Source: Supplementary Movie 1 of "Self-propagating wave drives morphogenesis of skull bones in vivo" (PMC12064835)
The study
The authors explant skull caps from mouse embryos, keep them alive in culture and film them to ask how the frontal bones expand toward the top of the head, and how cell motion, cell differentiation and tissue stiffness relate to that growth.

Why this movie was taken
It is part of setting up the live imaging, to look at the outlines of individual cells in the tissue. It shows a wholemount E14.5 skull cap with mosaic labelling by an adenovirus carrying Utr-RFP, so only some cells are visible. Utr-RFP is normally a utrophin-based reporter that binds filamentous actin; the paper does not spell this out. Single panel, grey scale, apparently inverted (dark = more signal). The printed clock runs from 0 to 480 min over 54 frames, some repeated; the interval is not stated but is roughly 9 to 10 min. Scale bar 10 µm. The exact cell type, position in the skull cap and orientation are not given.

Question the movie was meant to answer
What do the borders and shapes of individual labelled cells look like in the living skull cap, and what, if anything, happens to them over 8 h?

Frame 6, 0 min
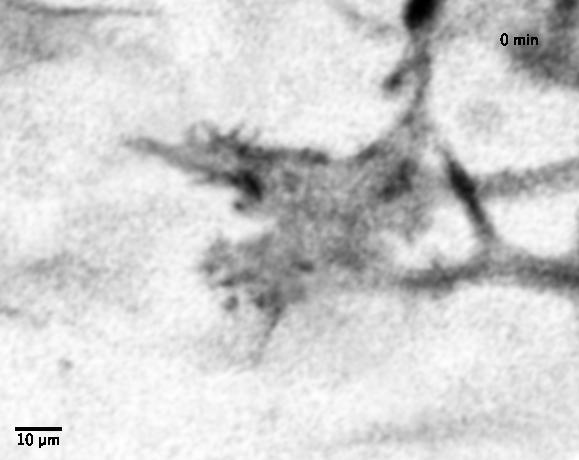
The skull cap at E14.5 is a thin, layered sheet in which mesenchymal cells and bone-forming cells lie in extracellular matrix beneath the developing skin. In the frontal bones, progenitors differentiate into osteoblasts as the bone front spreads toward the top of the head. Cells in such tissue typically move by pushing out actin-rich protrusions, gripping matrix or neighbours, and contracting. Utr-RFP should report filamentous actin, and because few cells carry it, the pale areas probably hold unlabelled cells and matrix rather than empty space. The film asks whether these cells keep their shape and contacts over 8 h or remodel them.

At the start, the central cell, or possibly two overlapping cells, is spread and branched, spanning roughly 65 µm without the closed polygonal outline of an epithelial cell. It extends a long tapering arm on one side, with short filopodia-like spikes along its edge, and a ragged lobe with actin-dense spots below. Actin is concentrated along the arm and concave edges, which suggests bundled, possibly tensed cortex. On the opposite side, slender labelled processes form a network, including a dense bar about 20 µm long; this could be a neighbour's process or a cell–cell contact. One frame cannot show direction of movement. The authors' caption calls such cells mesenchymal, which fits this shape, but whether this one is already on the bone-forming path is unknown.

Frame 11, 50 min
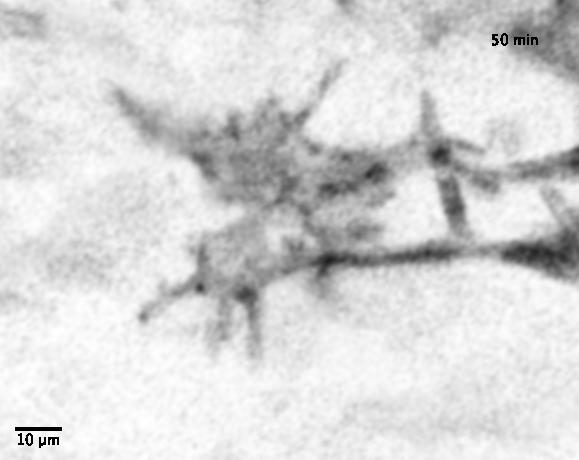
Over these 50 min the labelled cell rebuilds its edge but barely travels, exchanging protrusions while its body stays in place. The process that joined the dense labelled structure above loses its link by about 20 min and shortens to a stub about 10 µm long, which looks like detachment and retraction, although part of it may have left the focal plane. New spikes appear elsewhere: one of about 15 µm on the upper edge by 40 min, and several from the lower lobe, one arising between 40 and 50 min. Growth above 1 µm/min fits actin polymerising at the tips, probably probing matrix or neighbours. A faint sheet beneath the body spreads from 20 min and is gone by 50 min, like a lamella that failed to anchor.

From 30 min a gap opens between the upper and lower lobes, and the lower one runs into an increasingly actin-dense cable. This strengthens the two-cell possibility, but one cell thinning in the middle also fits. The crossbar persists but tilts, suggesting a lasting link.

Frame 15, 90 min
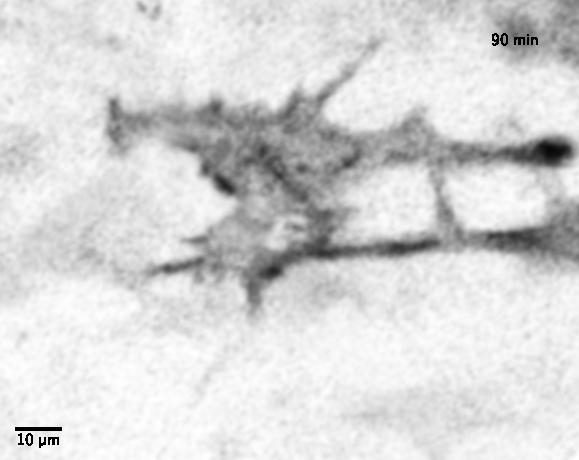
The cell is redistributing its grip: one long process pulls in from its far end while the opposite side keeps probing. Side branches where the crossbar meets the upper process disappear by 60 min, and the upright spike there sinks into a broad web. From 80 min the process's blunt, actin-dense end is in view and draws a few µm toward the body. That fits a released tip gathering actin as it contracts, though its release was not seen. The crossbar loses its dense upper node by 70 min and thins, so it is a weakening link rather than the stable one I suggested.

On the upper edge, the old spike shortens by 70 min and one of about 20 µm stands there by 80 min, implying growth well above 1 µm/min unless it tilted into focus. The opposite arm ends in a flared tip at 90 min, perhaps a new adhesion. Spikes below the lower lobe dwindle to one. Labelled strands still bridge the lobes, slightly favouring one cell. The body has not clearly travelled.

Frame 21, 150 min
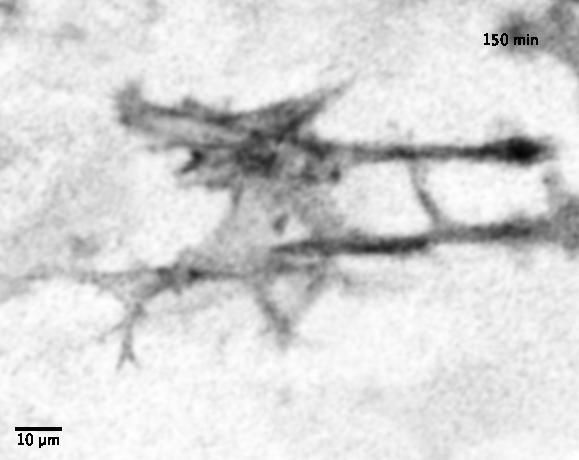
The labelled tissue now shows a directional change: the lower lobe extends away from the long processes while the upper lobe gathers inward. From about 110 min the lower lobe sends out spikes, and by 150 min a thin strand runs over 30 µm past its 90 min tip, beyond the field. A side branch reaches roughly 20 µm by 130 min and then forks at its end, while a second, nearer the body, lengthens by 140 min and becomes a V-shaped web by 150 min. This fits actin-driven probing, perhaps with some tips gaining anchorage.

In the upper lobe, actin collects in central clumps from 110 min and later along a concave margin, suggesting rising contractility. The retracting process narrows as its dense end creeps in another 6–7 µm at a steady pace, far slower than spike growth.

The crossbar appears separated at 110 min but spans the gap again by 140 min, so my "weakening link" was premature. The lower cable now tapers separately from the advancing strand, shifting the balance back toward two overlapping cells.

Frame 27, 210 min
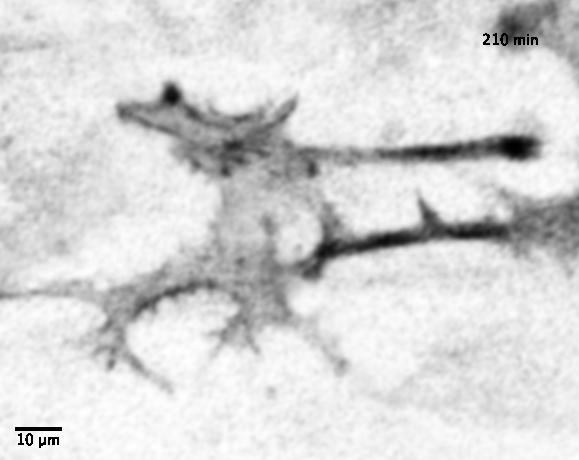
The cell is shifting its spread area toward the lower lobe, with new outgrowth there while older attachments loosen. The faint sheet joining the two lobes becomes broad and continuous, and the V-shaped web fills in by 170 min, then fans into spikes; a thin process of about 15 µm emerges beside it from 190 min. Between the two main lower protrusions, an actin-dense concave arc sharpens by 200–210 min. In spread cells, such arcs often carry tension between adhesions, so these feet are probably anchored.

The upper lobe loses its side spikes, and its upper-edge spike shortens by over 10 µm, while a dense actin knot gathers on its arm from 190 min. The crossbar frees itself from the upper process by 170 min and shrinks to a stub, while that process thins near the body but its dense end barely advances, so the steady retraction has slowed.

The lower cable's near end shifts about 8 µm away from the body as a gap opens, leaving a narrow link. Its far end broadens into a faint sheet with fine spikes of its own, which looks like the spread edge of another cell. The shared sheet now favours one cell for both lobes, correcting my last leaning, and the cable probably belongs to a neighbour.

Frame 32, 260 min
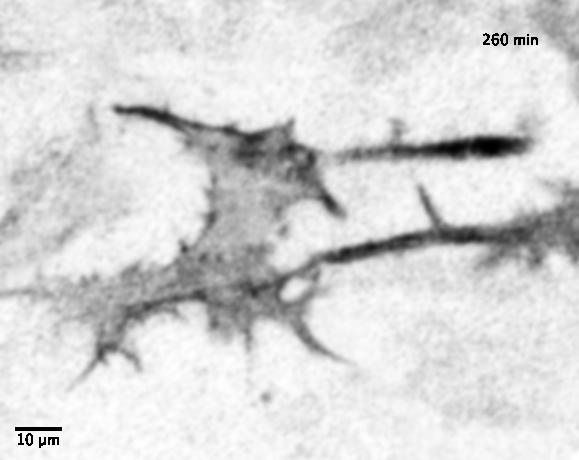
The cell is moving its bulk toward the lower lobe while it reorganises its links to the actin-dense cable: one contact breaks as another is remade. The thick part of the body shifts by about 6–9 µm in 50 min, against only 1–2 µm for a fixed spot nearby, so this is mostly the cell's own movement. The spur that joined the cable's near end toward the upper lobe comes free of the cable between 230 and 240 min, leaving a club-tipped process on the upper lobe and opening the enclosed gap. That fits a contact yielding under pull. Meanwhile a thin strand from the cable runs into the lower lobe by 240 min and becomes almost continuous with its concave arc, perhaps a tension-bearing line. The cable still fans out into a spiked sheet at its far end, so a cell–cell junction is likelier than a single cell.

The lower lobe fills in around its arc, which flattens, while its feet keep turning over: a central protrusion extends at 230 min and is gone by 240, and one foot forks anew by 260. The actin knot on the upper lobe's arm bears a spike, then disappears as the arm collapses into a single dense bundle by 260 min. The long process becomes barely traceable near the body from 250 min; its tip hardly moves, but its actin gathers inward, so it may be pinching off or leaving focus.

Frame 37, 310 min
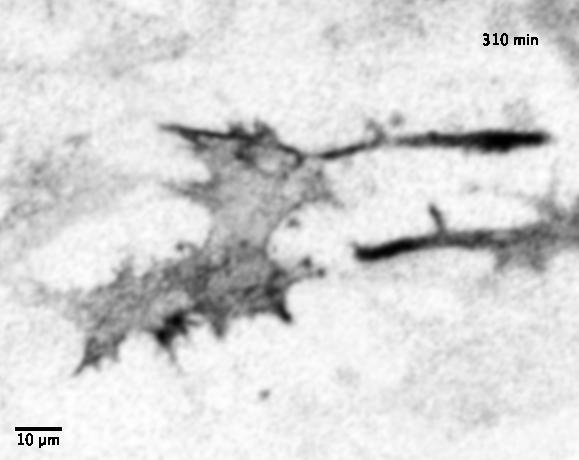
The labelled cell loses its link to the actin-dense cable and begins drawing in its edges. The thin connection opens between 270 and 280 min, and the cable's now blunt end then moves away by about 2 µm per 10 min, while the lower lobe's strands shorten to spots. Slow withdrawal from both sides fits a released contact better than a snapped cable, and the cable still runs into a spiked sheet at its far end, so a neighbour pulling back its process is likelier than a severed piece.

The lower lobe loses its long strand beyond the field by 300 min, and its slender foot nearest the cable shrinks to a dense stub between 290 and 310 min. From 280 min its smooth arc condenses into one dense actin clump with smaller spots beside it as the lobe becomes compact; this could be actin gathering over an adhesion, or adhesions releasing under contraction. The upper lobe's arm shortens by about 10 µm, and a fine new spike beneath it, long at 290 min, is drawn in to a short, broader prong by 310.

The long process is again traceable to the body from 290 min, and its tip shifts outward by nearly 4 µm, so my pinching-off idea now looks unlikely.

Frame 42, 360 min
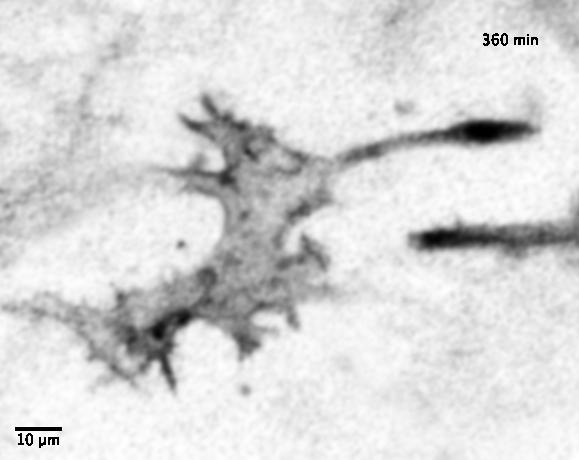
After drawing in, the cell is spreading again, while the detached cable keeps withdrawing. The cable's blunt end moves away at a steady 2 µm or so per 10 min, over 11 µm in all, its side spike shrinks to a nub, and the broad sheet at its far end recedes with it. This fits sustained contraction or migration of a neighbouring cell. The lower lobe pushes a ruffled edge into the vacated space but makes no visible new contact.

The lower lobe's dense actin clump persists and sends out a spike of about 15 µm by 350 min, which favours a lasting adhesion site over a releasing one. Straight bundles cross the lobe at 340–350 min, resembling transient stress fibres. Two slender feet on the cable side appear and vanish within 10 min, but the far end regains a strand reaching beyond the field.

The upper arm folds into a fan of spikes. The long process straightens and its bulbous end compacts, suggesting tension. Its tip shifts inward by only about 3 µm, no more than a fixed spot in the tissue drifts, so the tip is probably held where it is.

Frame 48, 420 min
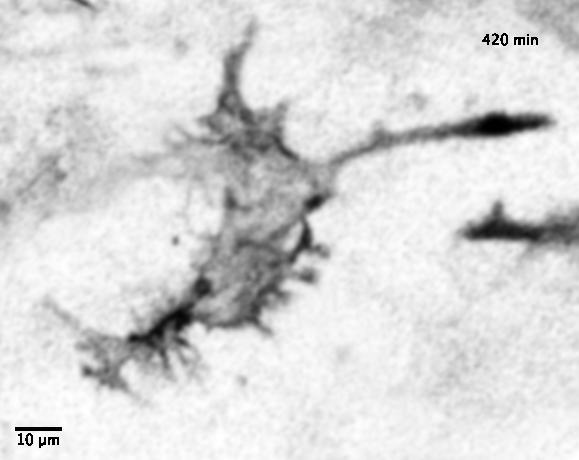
The cell narrows its main body slightly while driving new outgrowths from the upper lobe. The fan of spikes there folds in by 380 min, and from 390 min a tapered process rises from it, reaching about 20 µm by 420 min. This outgrowth lasts longer and is broader than most earlier spikes, so it may be stabilising as a protrusion. On the margin away from the cable, a fine thread runs out about 25 µm by 400 min, then gives way to a faint sheet by 410–420 min, probably a probing protrusion that spreads at its base.

On the cable side, a spur from the lower lobe meets the upper lobe around 380–390 min and encloses a small window, which narrows under an actin-dense strand. Such a fusion of edges strengthens the one-cell reading. The long central foot below withdraws by 410 min, and the far strand pulls in by roughly 10 µm. The dense actin clump stretches into a bar and grows a comb of spikes, probably a lasting anchor.

The cable retreats another 10 µm, pausing near 380–390 min, then sprouts a side spike. The long process's tip edges outward by 3 µm, so it still holds.

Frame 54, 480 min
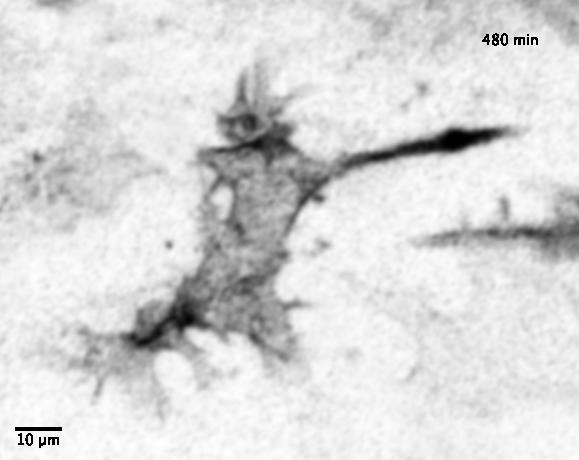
The cell ends the film still branched and holds its body almost in place over this last hour, but it is now hauling in its long process. After barely moving until 440 min, the process's dense end comes inward by roughly 8 µm in 40 min while its shaft thickens and gains actin, which fits contraction after its grip weakens. The upper arm collapses by 440 min, leaving a spiky cap above a transverse actin band, so I was wrong that it might be stabilising.

On the cable side, the strand enclosing the small window detaches and shrinks to a dense spot by 440 min. The margin becomes a smooth concave arc running into the long process, probably under tension. The opposite margin encloses a new window by 460 min. A broad ruffle on the lower lobe at 440–450 min narrows to a pointed foot, while the dense anchor persists.

The cable reverses, sending a thin tip about 14 µm back toward the cell between 440 and 460 min, and a broad spiked sheet comes back into view at its far end. This active regrowth, with a spread cell edge behind it, favours a neighbouring cell over a severed process, though focus may contribute.

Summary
Mesenchymal cells hold and remodel their place in tissue by extending actin-rich protrusions, gripping matrix or neighbours, and contracting. Utr-RFP should report the filamentous actin behind this. Over 8 h the central labelled cell, most likely one cell with two lobes, rebuilt nearly all its edge, and its bulk shifted by about 15 µm toward the lower lobe before stalling.

During the first 90 min it lost a link, probed with short-lived spikes and began drawing in a long process with a dense end. From about 110 to 260 min the lower lobe spread and forked, a continuous sheet joined the lobes, and a concave actin arc formed, probably under tension; most of the shift in bulk happened here. At 270–280 min the cell separated from the actin-dense cable, which withdrew slowly while the lower lobe briefly drew in and then respread. The upper arm collapsed, regrew from 390 min and collapsed again by 440 min. By 480 min the cell was less far-reaching but still branched, its long process thickening and shortening, while the cable had regrown a thin tip.

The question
The movie answers the question partly. It shows clearly that this cell's border is branched, spiky and concave, without a closed polygonal outline (0, 90 and 260 min), and that it changes continually: feet and spikes turn over within tens of minutes, contacts open, and the outline draws in, spreads again and draws in once more (310, 360 and 480 min) while the area of the labelled body changes little after 260 min. No division is evident, and the one net shift of the body, between about 120 and 260 min, did not continue as migration.

Some points remain unclear. Utrophin probes label lamellipodia only weakly and actin probes can alter cell shape (PMC5690639), so thin membrane may be missed. Unlabelled neighbours hide true contacts, and overlap and focus blur the limits of the cell and cable. One cell, described only as mesenchymal and of unknown orientation, cannot show what is typical, or how this behaviour relates to bone expansion.

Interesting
First, the cable's blunt end withdrew after separation (280–440 min), then sent back a tip of about 14 µm (440–460 min). Its far end fans into a spiked sheet like another cell's edge (180–340 and 460–480 min), so this is probably a neighbour breaking and re-exploring a contact. Confidence is moderate for the movement and the neighbour, and low for why it withdrew; two-colour mosaic membrane labelling with a cadherin reporter would test it.

Second, an actin-dense clump condensed from the lower lobe's arc at 280–290 min and lasted to 480 min, stretching into a bar, while nearby feet came and went. It may be a stable anchor. Confidence is moderate for its persistence and low for its function; a paxillin reporter with collagen imaging, or laser ablation to look for recoil, would test it.

Third, the long process kept a dense swelling from 80 min, with fast and stalled phases of shortening. This suggests contraction against intermittent grip, like a trailing tail, though tilt or focus could contribute. Confidence is low to moderate; volumetric imaging with a myosin reporter and acute myosin inhibition would test it.

